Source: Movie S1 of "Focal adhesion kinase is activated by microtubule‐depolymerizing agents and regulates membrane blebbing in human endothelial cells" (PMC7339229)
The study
The authors treat cultured human endothelial cells with IMB5046, a drug that depolymerizes microtubules, and examine the cells' shape, actin cytoskeleton and focal adhesions, and the signalling involved, including focal adhesion kinase.

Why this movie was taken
It is part of the basic description of how the drug affects living cells. HMEC-1 cells (human microvascular endothelial line) were treated with 1 μM IMB5046 for 1 h and then observed by live-cell imaging on an Olympus IX81 microscope with the stage heated to 37 °C. The picture is a single greyscale panel that looks like transmitted light; the exact optical mode is not stated, and no fluorescent marker is described for this movie. One frame was taken every 5 s; the printed clock (min:s) runs from about 00:02 to 04:58, so time zero is not the moment of drug addition. Scale bar 10 μm. There is no untreated control in the movie.

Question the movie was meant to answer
How do the shape and surface of the cells behave over about five minutes, after an hour in the drug?

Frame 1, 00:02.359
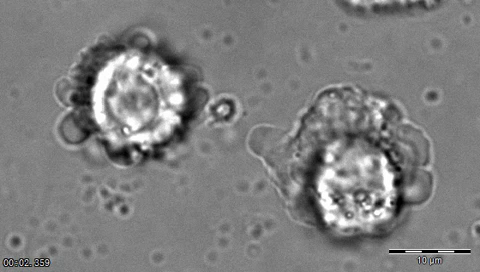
HMEC-1 cells are microvascular endothelial cells, which normally spread thin and flat on their substrate, anchored by focal adhesions. Their shape depends on a balance: microtubules support spreading and, in other work, hold the RhoA activator GEF-H1 inactive (PMC7399486), while the actomyosin cortex under the membrane pulls inward. Depolymerizing microtubules typically frees GEF-H1, and RhoA and ROCK then drive myosin II contraction; another microtubule-disrupting drug activates RhoA and ROCK in endothelial cells (PMC7303175). The movie tests how the cell surface behaves once that restraint has been removed for an hour.

Both fully visible cells have already lost the flat endothelial form. The left cell has drawn into a rounded body about 15 µm across with a refractile core of about 11 µm, what is probably the nucleus at its centre, and several round blebs of roughly 3–4 µm around its edge. The right cell is less symmetrical: its thick, granular body sits beside a thinner, textured region, and smooth, clear lobes bulge from both flanks. Lobes so poor in organelles suggest membrane pushed off the cortex by cytoplasmic pressure, as high contractility would produce, rather than actin-driven lamellipodia.

One frame cannot show whether these blebs are growing, retracting or static. Early apoptosis also causes rounding and blebbing, and without an untreated control the frame alone cannot assign the shape to the drug.

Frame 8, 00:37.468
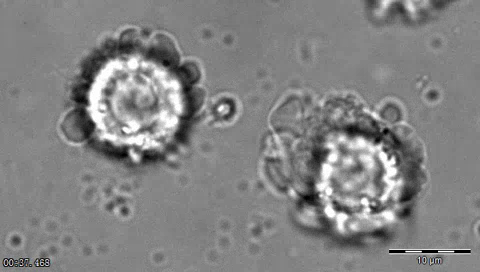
The blebs are active: both cells are pushing out new ones and withdrawing old ones within seconds, so the cortex is still working and these are not static swellings. In the right cell, a clear lobe appears on the upper left flank within 5 s and is near full size, about 5 µm, by 10 s, while the older lobe below it pulls back over some 20–30 s into creased, folded membrane. A round bleb of about 3 µm emerges at its upper right, the large right-flank lobes shrink, and the textured region beside the body draws in.

The left cell's small top bleb swells to about 4.5 µm within the first 5 s, then draws in by 00:17 as a second one opens beside it; more follow along its upper right. A small bleb on its left and another underneath withdraw, yet its lower-left bleb persists throughout.

Fast expansion and slower, wrinkling retraction fit the known bleb cycle (PMC3989058, PMC7817837): pressure inflates membrane detached from the cortex, then actin and myosin probably reassemble beneath it and drag it back. This strengthens the contractility reading, but early apoptotic blebs are also dynamic, so apoptosis remains possible.

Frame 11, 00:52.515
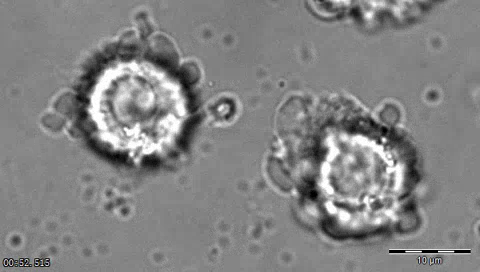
The cells keep cycling blebs, and the left cell now shows that a new bleb can arise beside, or from, an old one. Its long-lived lower-left bleb, about 4 µm wide, is joined within 5 s by a lobe just above it; 5 s later a bleb of about 3 µm projects from the outer side of this cluster as the original shrinks. The newly rebuilt cortex there is probably patchy, so pressure reopens a nearby weak spot; flow of cytoplasm out of the shrinking bleb may help. A narrow protrusion also appears at its top and persists, while its central body barely changes size.

In the right cell, the upper-left lobe draws in and the right-flank lobes retract, but a 3 µm bleb erupts at the lower right within 5 s. The third cell, partly visible above, gains a rounded lobe of about 5 µm at its edge, but this already holds dark granules, so it may be the cell's own rounded body moving into view rather than a fresh, clear bleb. Neither main cell body visibly fragments, though that does not exclude early apoptosis.

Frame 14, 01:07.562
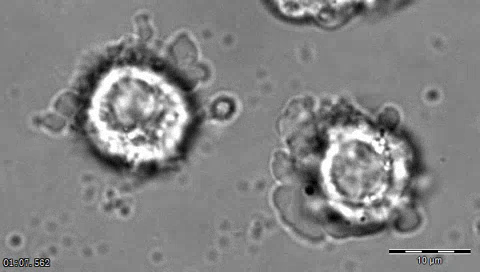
Bleb expansion is now concentrated on the lower left flank of the right cell. There the membrane, which had protruded only slightly, inflates between 00:57 and 01:02 into a clear lobe, then widens along the base to about 6–7 µm by 01:07. Neighbouring lobes above it shrink and crease over the same interval. Cytoplasm squeezed from them may help fill the new lobe, though a local break between membrane and cortex would suffice. Its granules stay mostly in the cell body, as expected if fluid enters faster than organelles and a cortex has not yet rebuilt beneath the membrane. Within that body a smooth, round region is now sharply outlined, probably the nucleus.

Turnover is uneven: the 3 µm bleb at the lower right persists throughout. In the left cell, the large upper-right bleb collapses by 00:57 as a neighbour emerges, reaching about 4 µm by 01:02; a smaller bleb then projects beside it. The outermost lower-left bleb shrinks into an angular shape with a narrow tip, probably because its rebuilt cortex contracts unevenly or the tip remains tethered. The left cell's body stays compact, with no sign of respreading.

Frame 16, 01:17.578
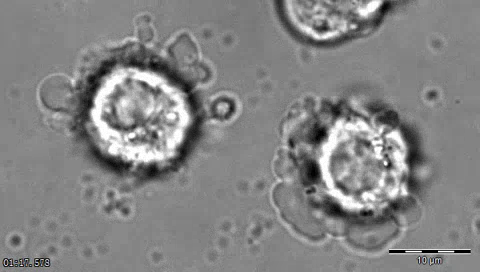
Bleb initiation is abrupt and local: both main cells look nearly quiet until 01:12, then each inflates a large bleb within one 5 s interval. On the left cell, a small bulge above the old lower-left cluster swells into a smooth bleb about 4.5 µm across, while the angular bleb below shrinks to a faint remnant. Reopening beside an old bleb recurs here, supporting a weak cortical region; fluid displaced from the older blebs may contribute.

The right cell's underside, a shallow bulge at 01:12, bursts into a clear lobe 6–7 µm wide. The neighbouring lower-left lobe holds its outline, so it has probably stopped expanding but not yet begun net retraction. The upper-right bleb draws in.

The left cell's top and upper-right blebs barely change, so bleb lifetimes vary widely even within one cell. The third cell loses its small edge bleb as its rounded body shifts about 2 µm further into view; since neighbours do not shift with it, this may reflect rocking on weak attachments or cortical contraction.

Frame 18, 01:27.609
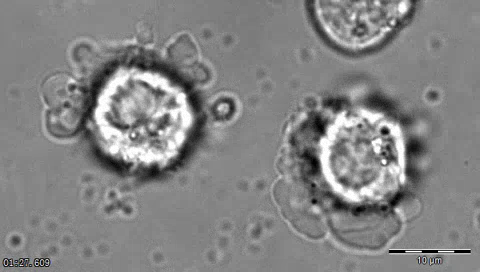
The left cell re-inflates its membrane almost exactly where the angular bleb had withdrawn. Within 5 s the faint remnant swells into a round bleb, about 4 µm across by 01:27, so the cortex there probably remains weak. The bleb above it stops growing and admits a few dark granules at its base, suggesting organelles follow once fluid has opened the way. A separate 3 µm bleb rises at the upper left as the narrow top protrusion fades.

The right cell's underside lobe widens from about 6.5 to 9 µm, taking in the small bulge beside it. Membrane detachment probably spread sideways along the cortex; the crease now inside the lobe could be slack membrane or early cortical recoil. Its lower-left neighbour still holds its outline.

The third cell moves about 4 µm sideways in 10 s, far faster than endothelial crawling. This favours rolling or drifting on weak attachments, though adhesions are not visible here.

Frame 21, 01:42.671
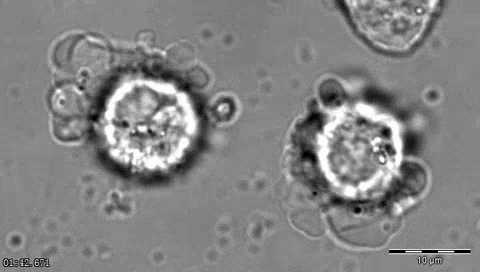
The left cell is now blebbing hardest at its upper left. The 3 µm bleb there gives way within 5 s to a lobe of about 5 µm, and the bulging region reaches about 8 µm across by 01:42, with a second contour inside it. Probably a fresh bleb has overlapped or arisen within an older one, again suggesting weak, newly rebuilt cortex. Dark granules remain near its base. The cell body draws in slightly on that side and its granules rearrange, crowding the smooth, probably nuclear region toward the side facing the blebs; contraction or slight rotation could do this.

The right cell's lower-left lobe, expanded by 01:07, finally retracts after 01:32, following a plateau of roughly 25 s. Its underside lobe keeps both width and crease, which favours slack membrane over early recoil. New rounded blebs of 3–4 µm appear within single intervals on its right flank, then its upper left.

The third cell moves on while its visible end tapers, so deformation or turning of a non-spherical body now seems likelier than simple drifting.

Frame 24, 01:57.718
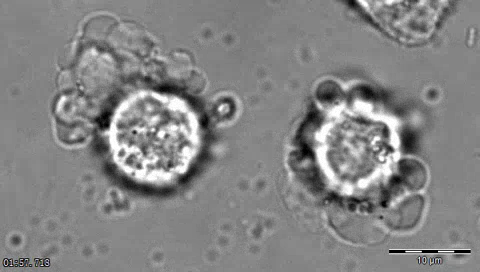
The left cell is pushing contents as well as fluid into a cluster of blebs along its upper side. The smooth, probably nuclear region of its compact body, still visible at 01:47, is lost by 01:57, when granules fill the body instead; over the same 10 s a lobe within the cluster turns into a rounded, finely textured mass. The nucleus may be leaving the body for the lobes, though it could simply have turned out of view or focus, and the mass may be just denser cytoplasm.

The cluster itself grows: by 01:47 a smooth bleb of about 5 µm has risen beside the upper-left lobe, and over the next 10 s the contours overlap and the bulging front spreads along the top. Meanwhile the body shifts about 1–1.5 µm away without much change in width. Cortical contraction or rolling on weak attachments could do this.

The right cell inflates a lower-right bleb of 4–5 µm within 5 s, which then holds for 10 s. Its underside lobe now narrows from about 9 to 7.5 µm as dark granules line its base, so retraction has probably begun there, about 30 s after it widened. A second bleb rounds up beside the upper-left one by 01:57.

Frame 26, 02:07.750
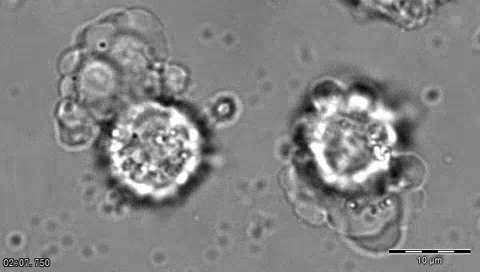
The left cell keeps expanding the bleb cluster along its upper side, again by inflating fresh membrane from ground that has already blebbed. A clear lobe about 6 µm across rises from the top within 5 s, then broadens over the next 5 s, while an outer lobe on the cluster's right side withdraws. The cluster now rivals the compact body in extent. The body shifts another 1–1.5 µm away, consistent with contraction or rolling on weak attachments, and begins to lose its thick, refractile rim, narrowing from about 12 to 11.5 µm while the whole cell's outline grows no smaller. Cytoplasm is therefore probably passing from the body into the lobes, though tilt or focus could contribute.

The right cell holds its lower blebs until 02:02, then reorganises them by 02:07: the lower-right bleb loses its clear outline as a lobe pushes out beside it from the underside, and granules enter behind the advancing membrane. The retraction I inferred earlier was therefore at most brief. Fluid may have passed between these lobes, but separate retraction and inflation would look similar. The lower-left membrane also becomes more lobed.

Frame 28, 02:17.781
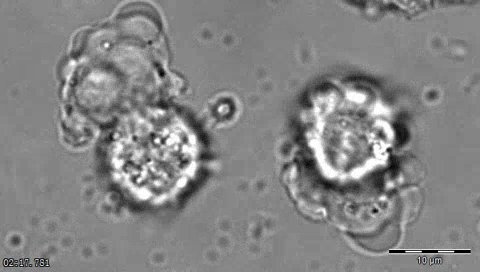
The left cell is retracting most of the small blebs around its cluster while reopening membrane at the top. The round blebs along the cluster's left side merge into a creased, flattened edge, and the one on its right crumples to an angular stub over 10 s, as expected if actomyosin reassembles beneath their membrane. After 02:12, a smooth bleb 5–6 µm wide rises from the clear lobe at the top, so even here the renewed cortex probably stays weak. The body barely moves, pausing its earlier shift, but its edge facing the cluster becomes less distinct; wider cytoplasmic continuity could explain this, as could tilt or focus.

In the right cell, a round right-flank bleb of about 4 µm loses its outline by 02:12, while the lobe just below becomes sharply bounded by 02:17. Cytoplasm may have passed between them, though a focus change could contribute. Its lower-left lobes crease and thicken, while the underside lobe holds. Bleb phases therefore remain locally independent.

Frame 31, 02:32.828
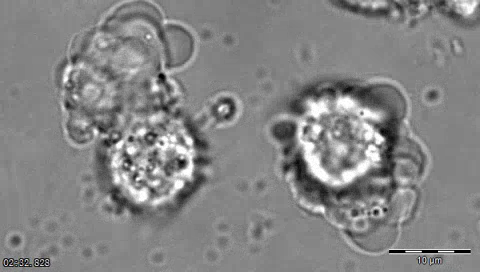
The right cell is shifting its active blebbing from the underside to its flanks, again through separate, quick inflations. Its right flank, where an outline faded earlier, starts to bulge by 02:22 and has a clear outer lobe with an older contour inside it by 02:27, so freshly rebuilt cortex has probably given way again. A dark, round bleb of about 3 µm also appears on the left flank by 02:27, then a smooth 5 µm bleb at the upper right by 02:32. The underside lobes hold while dark granules line up at one base, perhaps organelles stopped by a re-forming cortex. The body moves about 1 µm away from the right flank; contraction or rolling could do this.

The left cell inflates a clear bleb 5–6 µm wide at its base, on the cluster's right, within 5 s, without visible loss of its top bleb, so draining that bleb seems unnecessary. Older lobes become more granular and their boundary with the body blurs further. Since 01:47 the body's core has narrowed from about 12 to 10.5 µm while the cell's whole outline has grown slightly, which supports transfer of cytoplasm from body to lobes, though focus could contribute.

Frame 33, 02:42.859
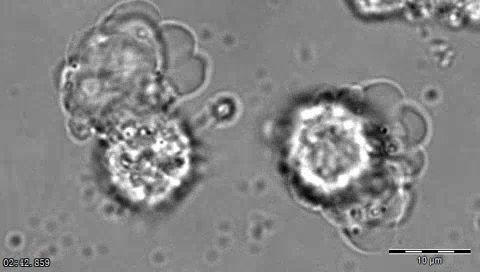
Both cells keep reopening membrane beside existing blebs. After 02:37 the left cell inflates a lobe about 5 µm wide just below the bleb on the right of its cluster. The older bleb does not collapse, and only a notch in the outline separates the two, so detachment probably spread sideways past a spot where membrane stays tethered to the cortex.

In the right cell, the left-flank bleb fades over 10 s, through retraction or a shift out of focus. The opposite flank first turns granular, then by 02:42 carries a clear, sharply bounded bleb of about 5 µm above a smaller lobe. Granules now lie behind these lobes, while the body moves roughly 1.5 µm further away; contraction or rolling remain possible. The underside lobe largely keeps its outer contour, but a dark granule now sits beyond the line at its base. This weakens my suggestion of a re-formed cortical barrier: any such cortex is probably incomplete.

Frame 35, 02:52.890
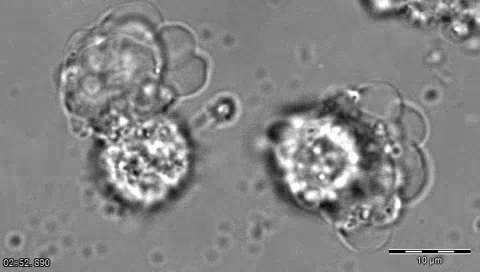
The right cell is reopening membrane on its right flank. The small lower lobe there loses its outline by 02:47, then within 5 s a clear lobe spans about 7 µm of the same flank. A dark contour and granules mark its base, so this is probably old bleb membrane lifted off a partly rebuilt cortex. Just below, the older edge draws in by about 1.5 µm and thickens into a sharp fold, as contraction beneath slack membrane would produce, while the underside lobe holds.

The left-flank bleb is back by 02:47, about 3 µm wide at its former site. It either re-inflated over weak cortex or returned to focus as the body turned. The body shifts roughly another 1.5 µm away from the right flank, widening the granular zone behind those blebs; this resembles the left cell's split into compact body and lobed cluster.

The left cell is quieter: its paired clear lobes and their notch persist, suggesting a stable tether. A small bleb appears at the upper left, while the one at the lower left crumples.

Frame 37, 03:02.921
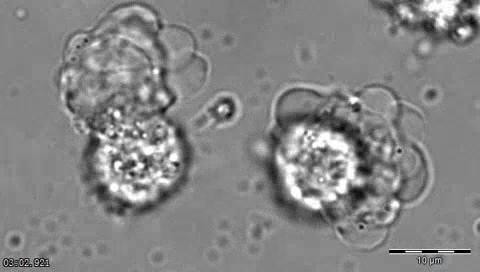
The right cell now opens a large bleb directly against its compact body, on the side away from the right-flank cluster, so the body's own surface can still detach and contractile pressure is not vented only through the lobed region. Within 5 s a clear lobe about 5 µm wide rises at the body's upper left, and over the next 5 s it reaches roughly 6 µm. Coarse granules now cross the body's centre, where a smooth, probably nuclear region lay earlier; as in the left cell, the nucleus may have shifted toward the lobes or only turned out of focus. The small left-flank bleb beside the new lobe loses its outline over the same interval. The detached area probably spread to include it, or its fluid was displaced, though a focus change could contribute. The body nearly stops moving away from the right flank, where a rounded contour sharpens inside the lower lobe, perhaps a renewed bleb or folded membrane.

The left cell keeps its notched lobe pair, while its upper-left bleb rounds up with dark granules inside. Its body shifts about 1 µm sideways over the 10 s without the cluster following, so rolling of the whole cell is unlikely here. Local contraction or a partial tilt fits better.

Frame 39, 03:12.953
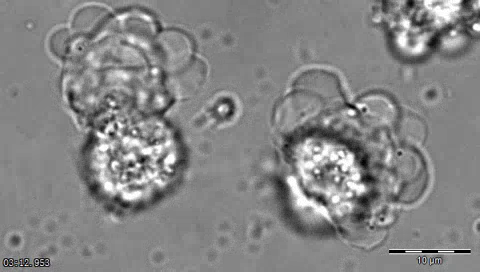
All three cells are inflating new blebs, so contractile pressure is still high in each. On the right cell, a clear lobe about 6–7 µm wide bursts out after 03:07, just above the recently opened upper-left lobe. That lobe stays full, so it need not have drained into its neighbour; detachment probably spread along weak cortex. On the body's lower-left side, a smooth, granule-free bulge also becomes distinct as the granular contents draw about 1–2 µm toward the right-flank cluster, reversing their earlier drift. This is probably another bleb, lying out of focus, with cytoplasm withdrawing behind it, though tilting of the body could look similar.

The left cell raises a top-left bleb of about 5 µm by 03:07, then a 3 µm one beside it by 03:12. Its older, granule-containing bleb persists between them, as does the notched pair, while the body barely moves. The third cell comes further into view with two smooth bulges on its lower edge, probably blebs, although its movement may have exposed them.

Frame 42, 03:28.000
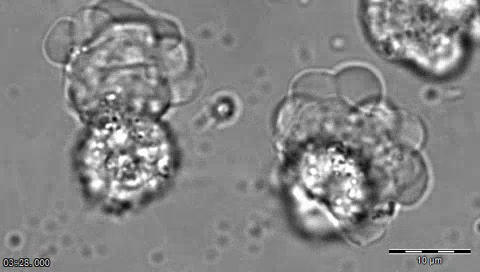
Bleb initiation is caught starting small here: on the right cell, a bud of about 1 µm sits in the cleft between the top lobe and the upper-right bleb at 03:22, and 5 s later a clear bleb of about 6 µm rises there. Detachment probably began at a local weak spot and spread quickly along the cortex as pressure filled it. The older top lobe stays inflated beside it. The earlier upper-left lobe turns granular and its boundary with the lobed region blurs, so organelles have probably entered as retraction begins. Below, dark granules bunch into a tight fold, consistent with local contraction.

The left cell enlarges its small left bleb to about 4 by 5.5 µm, while its neighbour turns granular. A clear lobe spreads about 10 µm across the cluster's top by 03:28 as the notched pair finally draws in and fades; displaced fluid may contribute. That tether was therefore long-lived rather than permanent.

The third cell shifts about 4 µm, its contour turning with it, which favours rolling on weak attachments.

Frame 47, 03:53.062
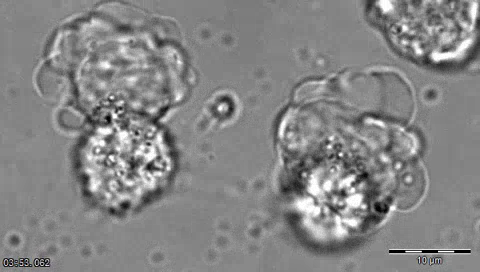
The left cell's lobed part now holds a distinct inner mass, which suggests much of the cell's interior has moved there. From 03:38 a rounded, finely textured region about 11–12 µm across stands out inside the blebs, bounded by a continuous contour and lacking the coarse granules of the compact body. It may contain the nucleus wrapped in cytoplasm, or be a rebuilt cortex seen inside lifted membrane. Around it the cell raises a lower-left bleb of about 5 µm by 03:38 as the one above turns granular, and its right-flank lobes draw in. Between 03:48 and 03:53 a 3–4 µm bleb opens where cluster meets body, so even this narrow junction can detach.

The right cell's body is refilling the smooth lower-left bulge. The dark boundary between bulge and granular contents breaks up from 03:43, and granules spread across it by 03:53. This supports a bleb being reoccupied by organelle-rich cytoplasm, although tilt or focus could contribute. Nearby, the clear underside lobe shrinks and its granular fold tightens into a dark knot, consistent with local contraction. At the top, a lobe bursts out beside the 6 µm bleb between 03:38 and 03:43. By 03:48 they share one outer contour about 9 µm wide with the old edge inside, so detachment probably spread sideways. The older top lobe fades, then reappears flatter.

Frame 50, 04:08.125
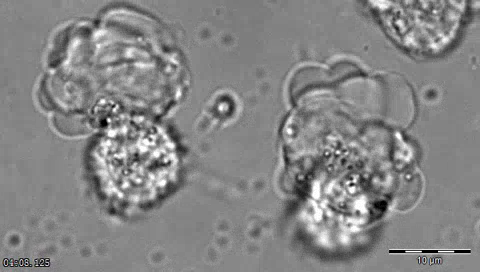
Both cells are still renewing blebs next to older ones. The left cell widens the bleb at its body-cluster junction from about 3.5 to 5 µm by 03:58, then holds it. The bleb just above draws in and gains granules, while a thin clear rim lies outside it by 04:03, probably membrane lifting off newly rebuilt cortex. At the junction, loose dark granules gather into a rounded knot by 04:08. Local contraction could pack them there, though tilt may contribute, as the body also shifts about 1 µm sideways while the cluster largely stays put.

In the right cell, membrane over the flattened top lobe begins to lift at 03:58 and forms a clear bleb about 5 µm wide by 04:03. By 04:08 a second, shallower one fills the cleft beside it. The large neighbouring bleb stays inflated, so its collapse was not needed to supply them. A narrow bulge also appears low on the left flank, while the right-flank fold draws in.

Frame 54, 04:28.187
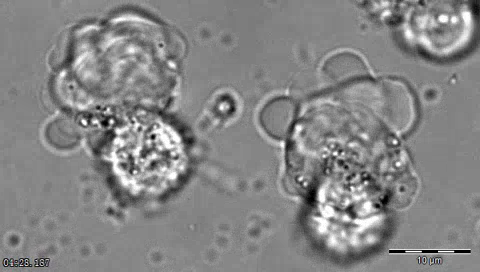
The right cell's upper side keeps exchanging one bleb for another, and here local flow between neighbours looks plausible. The shallow cleft bleb fills by 04:13 to about 6 µm wide, then holds. By 04:23 a new bleb of about 4.5 µm bursts from the upper-left flank, just as the clear lobe beside it loses contrast; only a faint outline remains at 04:28. The lobe may have drained into its neighbour, though thinning or a focus change could look similar. On the opposite flank, the fold flattens.

The left cell's junction bleb shrinks and turns angular by 04:23, then a round 4–5 µm bleb reappears there within 5 s, suggesting its cortex remains weak. The compact body's granules shift only about 1 µm, but they draw back from the membrane on the junction side, opening a clear pocket beneath it, while the granule knot strings out along the junction. That argues against tight local packing.

The third cell's granular part withdraws as a smooth round body enters beside it, either its own other part or another cell.

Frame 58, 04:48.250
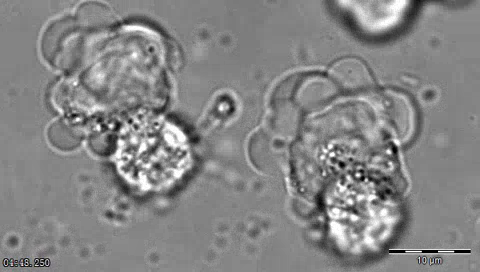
The right cell hands blebbing from site to site along its upper-left side. By 04:33 a clear bleb about 5–6 µm wide bursts out just below the existing upper-left one, which stays full, so draining that neighbour was unnecessary. By 04:38 the site left as a faint outline bulges again, suggesting that membrane and weak cortex remained there. The top bleb fades by 04:43, but 5 s later it is distinct again and a wider lobe encloses an older contour beside it, while the left-flank bleb shrinks. Local fluid exchange could link these changes, though focus may contribute to the fading.

The left cell inflates a top-left bleb of about 5 µm by 04:33. It holds until 04:43, then loses contrast as a larger lobe opens next to it. The pocket beneath its membrane rounds into a 3–4 µm bleb, which supports true detachment at the junction. Inside the lobed part an oval, finely textured region about 10 µm across now has a dark edge of its own and no coarse granules, as a nucleus would; it is clearer than before, but unlabelled.

The smooth body beside the third cell moves about 8 µm in 20 s, again too fast for crawling.

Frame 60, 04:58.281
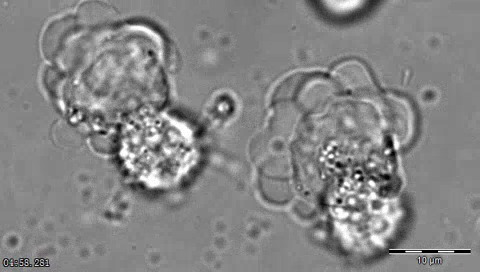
Both cells are still opening blebs beside old ones as the recording ends, so the contractile cycle shows no sign of running down. In the right cell, membrane just below the left-flank bleb begins to lift by 04:53, and by 04:58 it forms a clear bleb about 4 µm wide, separated from the older lobe by a thin inner contour. The older bleb's outline fades meanwhile, so fluid may have passed between them, though focus could contribute; its top blebs hold.

In the left cell, a rim lifts off the granule-containing left lobe and becomes a separate bleb about 5 µm long, probably over freshly rebuilt cortex. The lower-left bleb shrinks and fades while the junction bleb persists.

Over five minutes neither cell respreads and neither compact body visibly breaks up. Sustained, reversible blebbing fits the high contractility expected after microtubule loss, but RhoA and myosin activity are not visible, and this movie has no control or death marker. The study's companion movie makes committed apoptosis unlikely: when a FAK inhibitor is added to IMB5046-treated cells, large blebs like these are drawn back within minutes into rounded, intact bodies.

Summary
After an hour in IMB5046, the HMEC-1 cells are already rounded, and their surfaces keep blebbing throughout. Loss of microtubules is known from other work to release GEF-H1 and raise RhoA-driven myosin contraction (PMC7399486, PMC7303175). That would pressurise the cytoplasm and push membrane off the cortex; the molecular steps are not visible here.

Blebs of about 3–7 µm inflate within 5–10 s. They retract more slowly, creasing and admitting granules, probably as actomyosin reassembles beneath them. Some plateau for tens of seconds. New blebs often open beside or over old ones (00:52, 01:27, 02:52, 04:58), which suggests weak, newly rebuilt cortex.

A slower change runs beneath this cycle: each cell moves contents from a compact body into a lobed part. From about 01:42 the left cell gathers its blebs on one side, by 01:57 the smooth nuclear region is no longer visible in its body, and by 02:32 it has split into a lobed part and a granular body. That body's core narrows from about 12 to 10.5 µm while the whole outline grows slightly. The right cell begins with a thinner, textured region beside its body, looks more compact at 01:27, and is again clearly two-part by 03:28. Both are still blebbing at 04:58.

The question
The movie answers the descriptive question clearly. The two main cells stay contracted and do not respread, while their surfaces remodel continuously through local, reversible blebs. The 00:02 frame shows rounding and peripheral blebs; the intervals around 00:37, 01:17 and 03:28 show fast inflation; the 02:32 and 04:58 frames show the split into body and lobes.

It answers only partly what the drug does. Rounding happened before recording, and there is no untreated control. Contractility, RhoA, focal adhesions and actin are not visible. The companion movie helps: it apparently shows the same two cells, since the debris around them matches. After the FAK inhibitor PF-228, their lobed parts are drawn back over about two to three minutes; the left cell becomes smooth and round, and the right keeps only small surface bumps. Neither respreads within that movie. Blebbing is therefore reversible, and committed apoptosis is unlikely. The study's supplement also lists inhibitors of Src, Rho, ROCK, myosin II and p38 as preventing blebbing, but not those of Rac, Cdc42 or MLCK, which supports a Rho–ROCK–myosin drive.

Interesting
First, the nucleus may move into the lobed part, leaving organelles behind. In the left cell the smooth region in the body is lost between 01:47 and 01:57, and by 04:48 an oval, outlined region about 10 µm across lies in the lobes. In the companion movie a region of about that size reappears in the body as the lobes are drawn back. Confidence is moderate for the left cell and low for the right, since rotation, folded membrane or focus could mimic this. Nuclear and mitochondrial dyes with z-stacks would test it.

Second, the right cell goes from two-part to compact and back, while the left cell narrows between body and cluster (03:28). This could be a slow cortical oscillation with a contractile neck. In other work, unattached cells contract repeatedly after microtubule loss (PMC2705188), and suspended fibroblasts change shape over minutes by myosin II even with microtubules intact (PMC4275901). Confidence is low to moderate: only one return is seen, and rotation could explain the right cell. Myosin light chain imaging in 3D, with ROCK inhibition, would help.

Third, blebs recur beside old sites, often while neighbours stay inflated. Local cortical weakness may outweigh fluid exchange. Confidence is moderate for the recurrence, lower for the cause. Imaging membrane, actin and ezrin together, with tracer particles for flow, would separate the two.

